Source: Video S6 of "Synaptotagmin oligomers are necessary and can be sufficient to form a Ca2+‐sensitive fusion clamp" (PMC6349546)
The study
The authors use a cell-free system of purified proteins and lipids to test what Synaptotagmin1 (Syt1) and its self-assembly into oligomers do in vesicle docking and fusion. Small vesicles carrying VAMP2, with or without Syt1, are added from above to a t-SNARE-containing lipid bilayer suspended over 5 µm holes in a chip, and viewed from below by confocal microscope at 37 °C.

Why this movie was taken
It belongs to the calcium-addition experiments, here with vesicles carrying VAMP2 and Syt1 with the point mutation F349A, which destabilises Syt1 oligomers. In the assay, vesicles interact with the bilayer for about 10 min, free vesicles are washed out, and 1 mM calcium is added from the top. Vesicle lipid is labelled with ATTO647N-PE; the red signal is probably this dye, but the caption does not say. Single panel; printed clock in seconds, 0 to 514 s. The moment of calcium addition is not stated; no scale bar is given.

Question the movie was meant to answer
Does the fluorescence signal change in association with calcium when the vesicles carry mutant Syt1, and if so how and when?

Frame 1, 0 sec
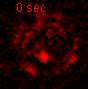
The system is a stripped-down synapse: small vesicles carrying VAMP2 and Syt1-F349A meet a t-SNARE bilayer spanning a hole in a chip. VAMP2 zippers with the t-SNAREs to pull the two membranes together, while Syt1 binds the acidic lipids and SNAREs through its C2 domains. In other work, Syt1 assembles into ring-like oligomers thought to hold docked vesicles short of fusion until calcium drives the C2 loops into the membrane and disrupts the ring. F349A weakens that assembly without being expected to abolish calcium binding, so the experiment asks whether calcium still triggers a response when the proposed clamp is compromised.

Labelled vesicle lipid is already associated with the bilayer: a weak, uneven signal fills a roughly round area, probably the suspended membrane, with one strong focus inside it and weaker ones toward its margin. The strong focus is probably a docked vesicle or small cluster. The weak signal could be moving vesicles, lipid from vesicles that have already fused, or background, and a single frame cannot separate these. Docked vesicles should stay compact; full fusion should let their dye spread into the bilayer and the focus fade. Whether calcium has arrived yet is unknown.

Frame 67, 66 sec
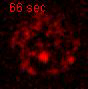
The system holds steady: the strongest vesicle focus neither fuses visibly nor detaches over 66 s. It stays compact and bright and wanders by less than about 0.1 µm, taking the membrane as 5 µm wide, and the main foci near the margin also persist.

In a fluid bilayer, lipid dye released by full fusion would probably spread across a 5 µm membrane within seconds, so a focus lasting this long argues against complete lipid mixing there. A stably docked vesicle or cluster fits best, though hemifusion or a stuck aggregate remains possible. In a closely matched assay most F349A vesicles move and fuse spontaneously, while a minority of about 15% stay docked (PMC7220375), so this focus may belong to that minority; its immobility alone does not show that a Syt1 ring is clamping it.

The weak signal is also largely fixed. Single samples flicker, but the same pattern of brighter patches and dark areas keeps its place throughout, so most of it is unlikely to be freely moving vesicles or dye already dissolved in a fluid bilayer; vesicles or lipid held in place are more likely. It dims by about a quarter at 8 to 12 s and recovers, probably a brief focus change. With no lasting response, this interval could precede calcium's arrival, or calcium could be present without effect.

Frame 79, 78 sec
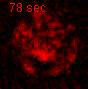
The bilayer-associated lipid stays quiet until 76 s, then shows the first lasting change. Within about 2 s, the strongest vesicle focus broadens sideways to nearly twice its former width, with a flank on one side about 0.7 µm away brightening abruptly at 77 s, and the weak signal rises over much of the suspended membrane, most steeply next to the focus. The focus keeps a bright core, and the foci near the margin persist.

This is what the start of fusion would probably look like: a pore or stalk joins the membranes, and labelled lipid flows out of the vesicle into the bilayer. If the dye was partly self-quenched in the vesicle, dilution would also brighten it. The remaining core could mean that only one vesicle of a cluster has fused, or that spreading was caught midway.

Calcium arriving and engaging Syt1-F349A is a plausible trigger, but its timing is unknown. Membrane movement during the addition, or vesicles shifting within a cluster, could look similar. True lipid release should next even out and fade.

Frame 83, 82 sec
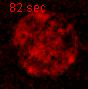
The vesicle lipid now appears to be mixing into the bilayer, as true release predicted. Over 4 s the bright core loses its peak and dissolves into a broad patch, while signal fills most of the suspended membrane up to its round edge. The brightening is ordered in space: membrane within about 1 µm of the former focus leads, and more distant membrane lags by several seconds. That fits lipid spreading out from the focus better than a vesicle detaching or a whole-membrane focus shift, though a contribution from either is not excluded.

One small vesicle has far too little lipid to brighten a 5 µm membrane this much. Even the whole visible focus held much less signal than the membrane has now gained, so other vesicles, dye dequenching as it dilutes, or a different source must contribute. Hemifusion would also spread outer-leaflet dye; lipid signal alone cannot show that a pore opened.

A compact spot remains where the flank brightened, and foci at the margin persist, so not every vesicle has responded. The sudden start after a quiet minute fits calcium arriving, still unconfirmed, and suggests Syt1-F349A vesicles had not all fused beforehand.

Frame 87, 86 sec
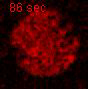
The vesicle lipid goes on mixing into the suspended bilayer, which brightens by nearly another fifth in these 4 s and becomes more even. The former cluster's main core is gone, but a compact spot about 0.7 µm beside it still stands out above the brighter membrane. This is probably a neighbouring vesicle or part of the cluster that has not mixed, or lipid held at that site. The other small bright and dark patches change every second, so they are not individual fusions.

The pace is informative. Freely diffusing lipid should cross a 5 µm bilayer in about a second or a few, yet filling has taken about 10 s since the first spread. Slow diffusion in a patchy membrane, or further vesicles adding lipid after the first release, could explain this, though no later vesicle can be singled out. One sector near the edge stays dimmer, which free mixing alone would not predict; that membrane may be absent, separated or out of focus.

A strong focus at the opposite margin persists, so some vesicles have still not responded, or are stuck at the rim. Calcium remains the likely but unconfirmed trigger.

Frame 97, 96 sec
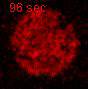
The vesicle lipid has nearly finished filling the suspended bilayer: the overall signal levels off by about 92 s, roughly 15 s after the first spread and at more than twice its earlier strength. A strong focus at the margin drops abruptly at 88 to 90 s. Those vesicles may have fused late, or moved or detached; no burst of spreading from that site is visible, so fusion there is only a guess. Another marginal focus merely stops standing out as the membrane around it brightens. The compact spot beside the former cluster persists.

Two gaps at the rim stay dark through the interval despite sample-to-sample flicker. Lipid in a connected fluid membrane should enter them within seconds, so membrane there is probably missing, separated or out of focus.

The fading predicted earlier has not begun. If this bilayer is continuous with membrane on the chip, released dye should drain outward, yet the surroundings stay dark. Either the dye is held in the hole, or more vesicles keep supplying it, or part of the glow has another source. Lipid mixing remains likely, but the plateau makes it less certain.

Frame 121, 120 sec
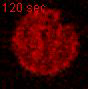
The system has reached a plateau: the labelled lipid stays spread over the suspended bilayer, with no new burst and almost no loss over these 24 s.

One of the two rim gaps fills at about 108 s and stays filled; the other keeps its place. Freely moving lipid should enter any connected fluid membrane within seconds, so the lasting gap is probably a local barrier, a missing or out-of-focus piece of membrane, or an obstruction, and the sudden filling of the first could be membrane spreading over it.

The bilayer is not uniform. Single samples flicker, but a compact spot stays fixed about 0.7 µm beside the former cluster, clearly above its surroundings. A second spot emerges farther inside the membrane from about 105 s, where signal was previously weaker than around it. Docked vesicles that have not mixed their lipid could explain both, but so could lipid aggregates or locally curved membrane; free vesicles should have been washed away before calcium, so the origin of the second is unclear.

Some 40 s after the first spread, the sharp rim and dark surroundings suggest that dye is retained within the hole. Most of the response was therefore a brief episode, consistent with a synchronising trigger such as calcium, but the signal alone cannot confirm that.

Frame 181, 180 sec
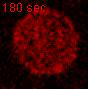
The labelled lipid stays in the suspended bilayer for another minute, with no new burst of spreading, but one site changes. The compact spot beside the former cluster, present since the first spread, loses its contrast between about 174 and 180 s. Its vesicles may have fused late, detached or moved; no wave of brightening follows, although the membrane already carries enough dye to hide a small release.

The membrane dims slowly, by about 6% up to 178 s, then more sharply from 179 s. The slow part could be bleaching or a small loss of dye; the sharp part affects the whole hole together and could be a focus change, which may also have hidden part of the spot's disappearance.

The remaining rim gap fills abruptly at about 127 s and its outer edge stays lit, so it was not a permanent barrier. A smaller dark patch remains just inside that edge, so membrane there is still uneven, out of focus or obstructed. Other inner spots persist at fixed sites when successive samples are taken together. The long plateau suggests that most vesicles able to respond did so in the early episode, or that the rest do not fuse visibly.

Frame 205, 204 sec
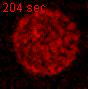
The labelled lipid remains in the suspended bilayer, with no new burst of spreading. The sharp dimming at 180 s lasts until about 184 s and recovers across the whole hole, which fits a brief focus change better than dye escaping or bleaching. The recovered level is still about 9% below that of the first half-minute of the plateau, so a slow loss is present, though small for two minutes after the first spread.

The compact spot that had stayed beside the former cluster does not return with the recovery, so its loss was lasting and not caused by the dip. Fusion, detachment or movement of those vesicles would all fit.

Two other inner spots remain at fixed sites. Their outlines change from sample to sample because the signal is noisy, but their places do not. Docked vesicles that have not mixed their lipid are a reasonable guess; lipid aggregates or curved membrane would look the same. The dark patch just inside the formerly open rim sector also stays, favouring a lasting local irregularity of the membrane.

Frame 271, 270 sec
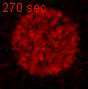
The suspended bilayer keeps its labelled lipid for another minute, with no burst of spreading and an almost constant overall signal. Just over three minutes after the first spread, the signal still fills the hole to its edge, so the membrane has evidently not ruptured. A closed pool of dye with little bleaching is now the simplest explanation; slow late fusion exactly balancing loss is possible but would need a coincidence.

Two inner spots and one at the rim keep their sites throughout. In single samples they fade into the noise, but over any 10 s both inner spots stand above the membrane around them. That is what immobile docked vesicles would do, so unfused vesicles there remain plausible, as do lipid aggregates or local bends in the membrane. They show neither the sudden loss nor the local spread expected of fusion.

The dark patch just inside the irregular rim sector also stays in place. The lasting bilayer-wide response therefore remains the one early episode. If calcium triggered it, its continued presence has produced no visible second wave.

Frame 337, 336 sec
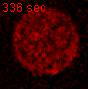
The suspended bilayer holds its labelled lipid for another 66 s, with no new burst of spreading and no loss of its sharp edge. The whole membrane dims twice. From 273 to 279 s it loses about 12% and then fully recovers; from about 324 s it dims again by some 15% and is still low at 336 s. The first recovery is too quick and complete for bleaching or escape of dye, so a focus or illumination change is more likely; the second only counts as fading if it continues. The surroundings stay dark, which gives no sign of where escaping lipid would go.

Two inner spots and one at the rim keep their places through both dips, although single samples flicker enough to make them seem to come and go. Stably docked vesicles that have not mixed their lipid could explain them, as could aggregates or locally curved membrane. None shows a sudden loss or local spread.

More than four minutes after the first spread, no later fusion is evident. The vesicles able to respond visibly were probably used up early, although single-vesicle fusions could now be hidden by the dye already in the bilayer.

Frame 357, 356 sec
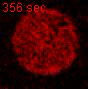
The suspended bilayer keeps its labelled lipid, with no new burst of spreading. The dimming at 325 and 336 s does not continue: the signal climbs back from about 339 s and regains most of its earlier level. A dip lasting some 15 s across the whole hole is too coherent to be noise, and its recovery rules out bleaching or escape of dye as its main cause, so a focus or illumination change is most likely. Some 280 s after the first spread, a retained lipid pool still fits best.

The bright rim patch and two inner spots hold the same sites, though their shape and strength vary from sample to sample. This makes lasting local features there more likely than noise, perhaps unfused or stuck vesicles, trapped lipid, or at the rim the membrane curving at the hole's edge; none releases a visible wave of dye. The dark patch just inside the irregular rim sector also persists, while other dark spots come and go within seconds and are not followed as real gaps.

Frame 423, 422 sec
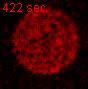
The suspended bilayer keeps its labelled lipid for another 66 s, with no new burst of spreading and no sustained fading. About 345 s after the first spread, signal still fills the hole to its edge and the surroundings stay dark, so a retained pool of dye in an intact membrane remains the simplest reading.

A row of dark spots crosses the membrane at 422 s, but it is absent at 411 s and resembles earlier flicker, so it is no evidence of tearing; an open hole in a fluid bilayer would be expected to reseal or grow.

Two inner spots and the rim patch stay at their sites and keep a similar contrast over this interval, although noise makes them indistinct in single samples. A few unfused vesicles held on the membrane would fit, and so would lipid aggregates or locally curved membrane. Whatever lipid sits there shows no visible delayed response.

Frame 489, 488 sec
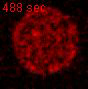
The suspended bilayer keeps its labelled lipid, with no new burst of spreading, but its signal steps down. After a slight rise to about 437 s, the whole membrane dims within a few seconds, by about 12%, and does not recover by 488 s. The interior loses somewhat more than the lower rim, leaving the rim relatively brighter. Earlier dips reversed within seconds to about 20 s; this one has lasted about 50 s. Bleaching should be gradual, and escaping dye should leave some trace outside, yet the surroundings stay dark, so a lasting focus or illumination change is the likeliest cause, though some real loss of dye cannot be excluded.

The two inner spots keep their sites and most of their contrast across the step, as does the rim patch, so none of them supplied it by fusing or detaching. A few vesicles caught on the membrane without mixing would fit; aggregates or curved membrane remain possible.

About 410 s after the first spread, the early episode is still the only clear response, and the intact round edge argues against rupture.

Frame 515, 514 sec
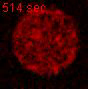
The suspended bilayer holds its labelled lipid to the end of the recording, with no new burst of spreading. Signal still fills the hole to its edge. The interior is no dimmer at 514 s than at 488 s, but the step down near 440 s has not reversed: the membrane ends about 17% below its early plateau, yet at nearly twice its level before the spread. Most of the dye signal has therefore been retained for over 400 s in an intact membrane.

The two inner spots and the rim patch also persist at their sites; their apparent changes of outline are within the flicker and are not evidence of fusion. A few unfused vesicles, lipid aggregates or uneven membrane could produce them.

Overall, one abrupt episode beginning after 76 s dissolved the main vesicle focus and left a lasting membrane-wide signal that first rose around that focus. This fits Syt1-F349A vesicles remaining docked and then fusing, perhaps on calcium's arrival, which would mean weakened oligomers do not abolish triggered release. But the visible focus held too little signal to account simply for the whole rise, and without the addition time or content release, neither the trigger nor full fusion is proven.

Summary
VAMP2 on the vesicles pairs with t-SNAREs in the suspended bilayer to dock and fuse the membranes. In other work, Syt1 oligomers are thought to restrain this fusion until calcium drives Syt1 into the membrane; F349A weakens the oligomers. From 0 to 76 s, a compact focus, probably docked vesicles, stayed nearly still over a weak, patchy signal that was itself fixed in place. From 77 s the focus broadened and by about 82 s had dissolved, while signal rose across the bilayer, first around the focus and several seconds later at distant membrane. The rise levelled off by about 92 s at a little over twice its starting strength. A marginal focus was lost abruptly at 88 to 90 s, rim gaps filled at about 108 and 127 s, and a compact spot left beside the main focus was lost at 174 to 180 s. Otherwise signal declined slightly, dipped and recovered three times, and stepped down about 12% near 440 s, with no second burst or rupture; two inner spots and a rim patch stayed fixed to the end.

Lipid mixing explains the focus dissolving and the outward order of the rise. It less easily explains the size and persistence of the membrane signal, since the visible focus held only about a tenth of what the membrane gained.

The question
The movie answers partly. Signal clearly changes: quiet to 76 s, a spread and rise half complete at about 80 s and nine-tenths by about 87 s, then a lasting plateau that ends about 17% below its peak level. Its link to calcium is not established, because the addition time is unknown and no separate calcium signal is identified. In the companion wild-type movie, signal also spreads abruptly from many compact foci to fill the hole, but rises in about 2 s and loses most of that rise within a few seconds more. The F349A response shown here is therefore slower and far longer lasting, though one hole of each kind, filmed at different rates, cannot show that the mutation is the cause. In a closely matched assay from related work, about 85% of F349A vesicles fused spontaneously, and the remaining docked minority fused promptly with calcium, much like wild type (PMC7220375). The dissolving focus is compatible with that minority responding, but spontaneous fusion or disturbance by the addition could look similar, and vesicles that fused during the preceding ten minutes would be unseen.

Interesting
1. The bilayer kept most of its signal for over 400 s inside a sharp edge, with dark surroundings, whereas fusion in this kind of assay is usually recognised by a burst and fall as lipid diffuses away (PMC7220375). Lipid may be trapped in this hole, or another source may contribute. A calcium dye in the bilayer is a weak candidate, because it normally saturates within a single frame of calcium's arrival (PMC11685451), while this rise took about 15 s and spread from the focus. Retention is clear; its cause is unsure. Photobleaching part of the membrane, checking emission spectra and adding calcium without vesicles would help separate these.

2. The strongest focus hardly moved for about 76 s despite the weakened oligomers. Remaining Syt1 contacts, several SNARE complexes or aggregation could anchor it. I am confident it was immobile, but not that it was a single vesicle. Tracking single vesicles carrying wild-type, F349A or no Syt1 would test this.

3. Compact sites did not respond together: the main focus dissolved by about 82 s, a marginal one was lost at about 89 s, one beside the main focus at about 177 s, and inner spots never. Vesicles may differ in readiness, or some may be stuck, detached or not vesicles at all. The order is clear, the reason is not. Imaging lipid and content dyes together with a calcium indicator across many holes would test this.

